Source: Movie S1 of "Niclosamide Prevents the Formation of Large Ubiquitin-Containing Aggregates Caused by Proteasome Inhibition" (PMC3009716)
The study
The authors made a population of human SH-SY5Y neuroblastoma cells that stably expresses GFP fused to ubiquitin. They use it to study how cells handle ubiquitinated proteins when the proteasome is blocked, and how this relates to autophagy and lysosomes.

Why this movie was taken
It is part of the basic description of the cell system. Live cells were given 20 µM MG132, a proteasome inhibitor, and kept at 37°C in 5% CO2. Green is GFP-ubiquitin, both free and attached to other proteins; there is no other marker. Single panel, fluorescence microscope with a 40x oil objective; 24 focal planes 0.5 µm apart were taken at each time and, per the methods, combined into one extended-focus image. Imaging began one hour after MG132 was added. The printed clock (read as h:min) runs from 00:00 to 11:00, so add one hour for time in drug. The caption says one image every 15 min, but the file has 23 frames, suggesting about 30 min per frame. Scale bar 10 µm.

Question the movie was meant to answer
Does the distribution of GFP-ubiquitin within the cells change during proteasome inhibition, and if so how, where and when?

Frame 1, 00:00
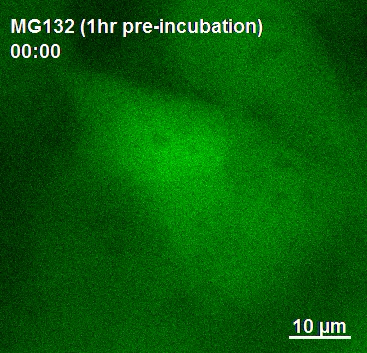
These neuroblastoma cells keep ubiquitin in constant circulation: ligases attach it to proteins, deubiquitinases recover it, and the proteasome degrades many of the proteins tagged with chains. GFP-ubiquitin joins the same traffic, so its signal combines free ubiquitin, ubiquitin on histones and other stable targets, and ubiquitin on proteins awaiting destruction. MG132 blocks proteolysis in the proteasome while tagging continues, so conjugates should build up and free ubiquitin should be drawn down. In other cells, such surplus is often gathered into inclusions, including an aggresome carried along microtubules to the centrosome, and autophagy can clear part of it. The movie asks whether these cells also relocate their ubiquitin.

After one hour in drug, the cells still hold GFP-ubiquitin in a dispersed pool. The central cell tapers at its upper end and has a broad, brighter middle that grades smoothly into the rest of the cell, with no distinct foci. That middle is probably the nucleus, or just the thickest part of the cell; a faint darker patch within it could be a nucleolus, but no nuclear marker settles this. Neighbouring cells are dimmer, probably because they express less reporter. Conjugates may already be accumulating, since diffuse signal cannot separate them from free ubiquitin, and blur and noise could hide small clusters.

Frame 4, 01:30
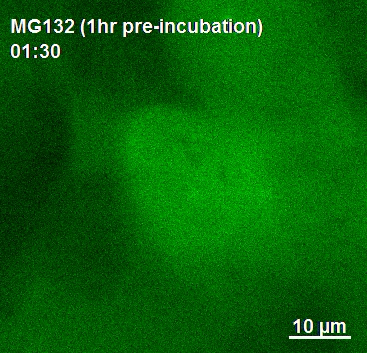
By two and a half hours in MG132, the central cell has changed shape but has not visibly gathered its ubiquitin into inclusions. Its brighter GFP-ubiquitin region first extends toward the lower end of the cell, then by 01:30 the cell is broader and rounder, with a dim remnant of its former taper at the upper end. The cell has probably drawn in and thickened its body by remodelling its cytoskeleton and adhesions; ordinary motility or early drug stress could do this, and focus may contribute.

The bright region now spans over 20 µm, so thick cytoplasm probably contributes, weakening the idea that it marks the nucleus alone. Small darker patches persist within it, perhaps nucleoli or vesicles that exclude the reporter. In other cells, proteasome block raises conjugates within hours and can draw ubiquitin off histones, but this diffuse signal reveals neither. Any conjugates accumulating here remain dispersed or in clusters too small to resolve.

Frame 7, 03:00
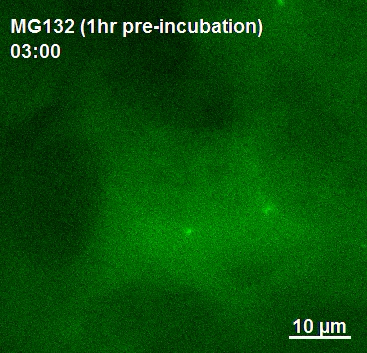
Between two and a half and three hours in MG132, the cells begin to concentrate GFP-ubiquitin at discrete sites. Two foci appear in the central cell or cells by 02:00 and persist through 03:00, each 1–2 µm across, while the upper neighbour gains one by 02:30. By 03:00 each holds visibly more signal above its surroundings. Their persistence argues against noise. The likeliest explanation is that undegraded conjugates, with proteins that bind ubiquitin chains, are collecting into small inclusions.

The central pair moves apart from roughly 8 to 13 µm as the cell body shifts and flattens. Blurred borders leave it unclear whether they share a cell. If not, each could be an early aggresome at a centrosome; ubiquitin-coated vesicles also remain possible.

The cytoplasm around the foci now stands out as a brighter band, with a dimmer area above it. That area may be a nucleus losing ubiquitin to the cytoplasm, or one simply exposed as the cell flattens. The dispersed pool dims in neighbours too, where thinning, focus or bleaching may contribute. Most ubiquitin remains dispersed.

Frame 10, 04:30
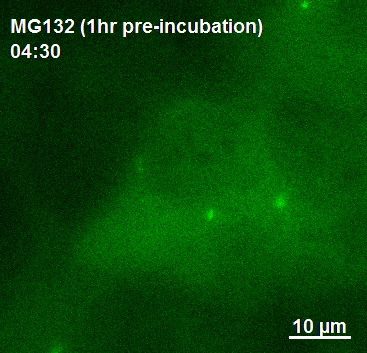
Between four and five and a half hours in MG132, the cells enlarge the foci they already have, and GFP-ubiquitin is now collecting in neighbours too. Both central foci become brighter and broader, the right one reaching nearly 2 µm. The upper neighbour keeps its focus, and another persists at the lower left from 03:30. Growth at a few stable sites suggests that conjugates, or smaller clusters, are being captured by established inclusions, although no deliveries are resolved.

The central pair draws from about 13 to 10 µm apart by 04:00, then separates slightly, so the foci shift with the cell but do not fuse. About one prominent focus per probable cell would suit early aggresomes, but boundaries and centrosomes remain unseen.

By 04:30 a rounded, dimmer area lies above the foci, with brighter cytoplasm below. It may be a nucleus, further weakening the early nuclear reading of the bright middle and making the foci juxtanuclear. Most ubiquitin still appears dispersed.

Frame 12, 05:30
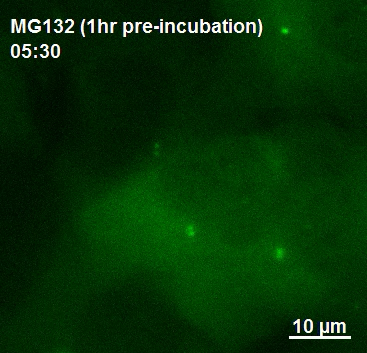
Between five and a half and six and a half hours in MG132, the cells keep their existing inclusions and carry them along as they shift. The central pair separates from about 11.5 to 14.5 µm by 05:00 and stays near that distance. In the next half hour both central inclusions and the upper neighbour's focus move 3.5–6 µm the same way, with their surrounding cytoplasm. Neither central focus clearly grows.

By 05:30 the left focus shows two or three lobes, suggesting that the inclusion is several small aggregates packed together, as expected if clusters are gathered without fully merging; sharper focus may simply reveal this. A faint streak at the cell's upper-left edge likewise resolves into two puncta just over 1 µm apart. They lie where the cell meets a dimmer neighbour, so either could own them.

A dim oval with a partial brighter rim now supports the nuclear reading. The left focus lies at its lower edge, and the right one may belong to a second, fainter oval beyond a brighter strip. The darker diffuse signal could reflect focus or display scaling, so it does not show depletion.

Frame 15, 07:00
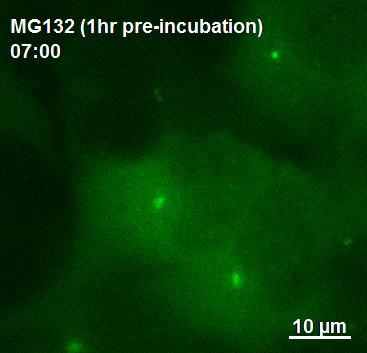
Between six and a half and eight hours in MG132, the cells add GFP-ubiquitin to the inclusions they already have rather than start many new ones. The left central inclusion gains roughly a third in signal above its surroundings and the right one slightly less, while the small peripheral pair of puncta gains none. That contrast argues against a display change and suggests continued capture, although no deliveries are resolved.

From 06:00 a brighter cytoplasmic strip clearly separates two dim ovals, with one focus beside each. These are probably two nuclei, each with its own juxtanuclear inclusion, as expected for early aggresomes in adjoining cells, although a binucleate cell remains possible. The left inclusion travels about 60° around the edge of its oval yet stays 8–9 µm from the oval's centre. The nucleus may be turning, or the centrosome and its inclusion may be sliding along it. The foci separate from about 14.5 to 17.5 µm, mostly by 06:30.

The peripheral pair moves nearly 9 µm, keeping its spacing. It now lies in a dim neighbour, beside that cell's probable nucleus, so it is likely that cell's own small inclusion.

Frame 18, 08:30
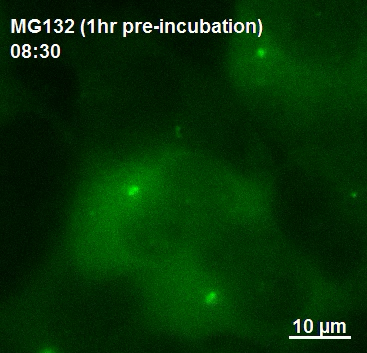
Between eight and nine and a half hours in MG132, the cells keep their inclusions as separate bodies, reposition them and slowly load more GFP-ubiquitin into them. Both central inclusions gain about 10–15% in signal above their surroundings, with little change in width, so material is probably packing in at sites close to the resolution limit.

The central pair separates from about 17.5 to 21.5 µm by 08:00, then holds that distance as the surrounding cytoplasm shifts. The left inclusion stays in bright cytoplasm beside one probable nucleus and moves a further 40° or so around its edge; the right one stays beside the other. This favours two adjoining cells, each carrying its own early aggresome, though centrosomes and boundaries remain unseen. The left inclusion's outline varies between two-lobed and compact, which rotation or focus could produce.

A small punctum appears near the left cell's outer margin by 08:30, about 8 µm from the main inclusion, so not all concentrated ubiquitin lies beside the nucleus. The peripheral pair moves about 7 µm back toward the central cells while staying beside the dim neighbour's probable nucleus.

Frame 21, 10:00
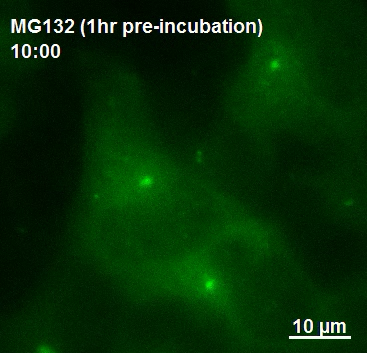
Between nine and a half and eleven hours in MG132, the cells remodel their shape while keeping one prominent inclusion each. The cell with the left inclusion spreads a broad process upward, reaching about 17 µm beyond the inclusion by 10:00; overlap with the dim neighbour leaves its start uncertain. The inclusion has moved a further 40° or so around the probable nucleus and now lies between the nucleus and the process, as an aggresome held at the centrosome would in a cell turning its axis that way. The right inclusion remains beside its dim nuclear oval, now partly outlined by an arc of cytoplasm. The pair closes gently from about 21.5 to 19.5 µm, probably because their cells move.

Both inclusions still gain signal slowly, the left one by roughly a tenth or more, so capture continues to outpace any clearance. A body near the lower left comes into fuller view at 09:00 and 09:30, about 3 µm long, so inclusions probably differ in size between cells. The peripheral pair shifts about 5 µm, mostly by 09:00, and gains little signal. Diffuse GFP-ubiquitin persists, perhaps including substantial soluble conjugates.

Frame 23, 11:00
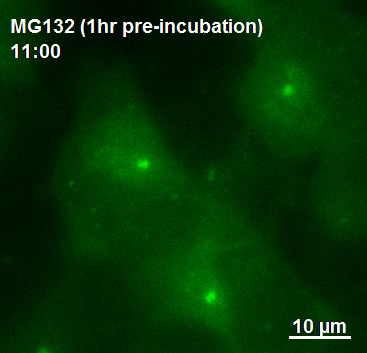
Between eleven and twelve hours in MG132, the cells keep loading their main juxtanuclear inclusions, which reach their highest signal of the movie at 11:00. The central pair separates from about 19.5 to 24 µm, mostly by 10:30, and the upper neighbour's focus shifts nearly 5 µm with its rounding cell body, so the inclusions still travel with their cells. The left one ends on the side of its probable nucleus facing the process.

The left cell widens outward. A small punctum near that margin ends about 12 µm from the main inclusion, up from 8.5 µm, and so is not being collected. Several fainter puncta are seen at 10:30 and 11:00, some overlying the nuclear oval. They may be small aggregates, ubiquitin-coated vesicles or nuclear bodies. Similar faint spots were detectable earlier against more noise, so they need not be new.

Overall, the block relocates some GFP-ubiquitin from the dispersed pool to about one inclusion per cell, visible from about three hours in drug and still gaining at twelve. Their placement suits aggresomes, but lysosomal involvement remains untested here. Much ubiquitin stays diffuse.

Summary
Ligases keep tagging proteins with ubiquitin while MG132 blocks their destruction, so conjugates should accumulate, and GFP-ubiquitin reports them together with free ubiquitin. From one to two and a half hours in drug (clock 00:00–01:30), these neuroblastoma cells keep the reporter dispersed. At about three hours (02:00) they begin concentrating it in micrometre-sized foci. These roughly double in signal by five and a half hours (04:30), pause, then gain another 50–90% between 05:30 and 11:00, mostly by brightening rather than widening. Undegraded conjugates are probably being captured by a few established inclusions, although no deliveries are resolved. In other human cells in MG132, an aggresome marker likewise gathers at the centrosome from about 2 h and spreads until 8–10 h (PMC9033585).

Meanwhile the cells carry these inclusions as they spread and shift. The central pair separates from about 8 to 24 µm without fusing, and dim ovals suggest two nuclei, each with its own inclusion. From 05:30 to 11:00 the left inclusion travels nearly halfway around its probable nucleus while staying at its edge. Much GFP-ubiquitin remains diffuse throughout.

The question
Partly answered. The distribution does change: GFP-ubiquitin is diffuse at 00:00, forms discrete foci from 02:00 (clear at 03:00), and occupies larger inclusions by 04:30 that persist and keep gaining through 05:30, 08:30 and 11:00. Several cells do this, with about one prominent inclusion each, apparently cytoplasmic and beside the nucleus. From 03:00 the probable nuclei also look about a third dimmer than the cytoplasm near the inclusions, which fits ubiquitin leaving the nucleus but also a flattening cell. A smaller punctum lies near the left cell's margin from 08:30.

The movie leaves the location imprecise, because nuclei, centrosomes and cell borders are unmarked. It cannot separate conjugates from free ubiquitin or measure depletion of the diffuse or nuclear pools, since bleaching, focus and display scaling are uncontrolled. Without an untreated movie, it also cannot attribute the change to MG132.

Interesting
1. Each probable cell keeps about one prominent inclusion, and the left one follows the nuclear edge around to the side facing a new process. Anchoring to a centrosome that reorients with the cell could explain this; fairly sure of the path, less of the cause. Test: label centrosomes, nuclei and membranes live, then add nocodazole or block dynein. In HeLa cells nocodazole prevents MG132-induced ubiquitin aggregates (PMC3072527).

2. The main inclusions are still gaining signal after twelve hours in drug, while a small peripheral pair of puncta in the same field is not. Capture may scale with how much reporter a cell makes or with transport to its centrosome. Moderate confidence, because focus affects measured signal. Test: measure total inclusion fluorescence from raw stacks, photobleach inclusions to follow exchange, and compare bafilomycin treatment.

3. The peripheral pair keeps a spacing of about 1 µm and, from about 06:00, stays beside the probable nucleus of a dim neighbour. It is probably that cell's own small inclusion, perhaps on its two centrioles. By contrast, the punctum near the left cell's margin ends farther from its inclusion, so it may be a ubiquitin-coated vesicle or an aggregate not coupled to inward transport. Moderately sure of position, unsure of identity. Test: faster imaging with centrin, p62, LC3, endosome and lysosome markers, plus correlative electron microscopy.

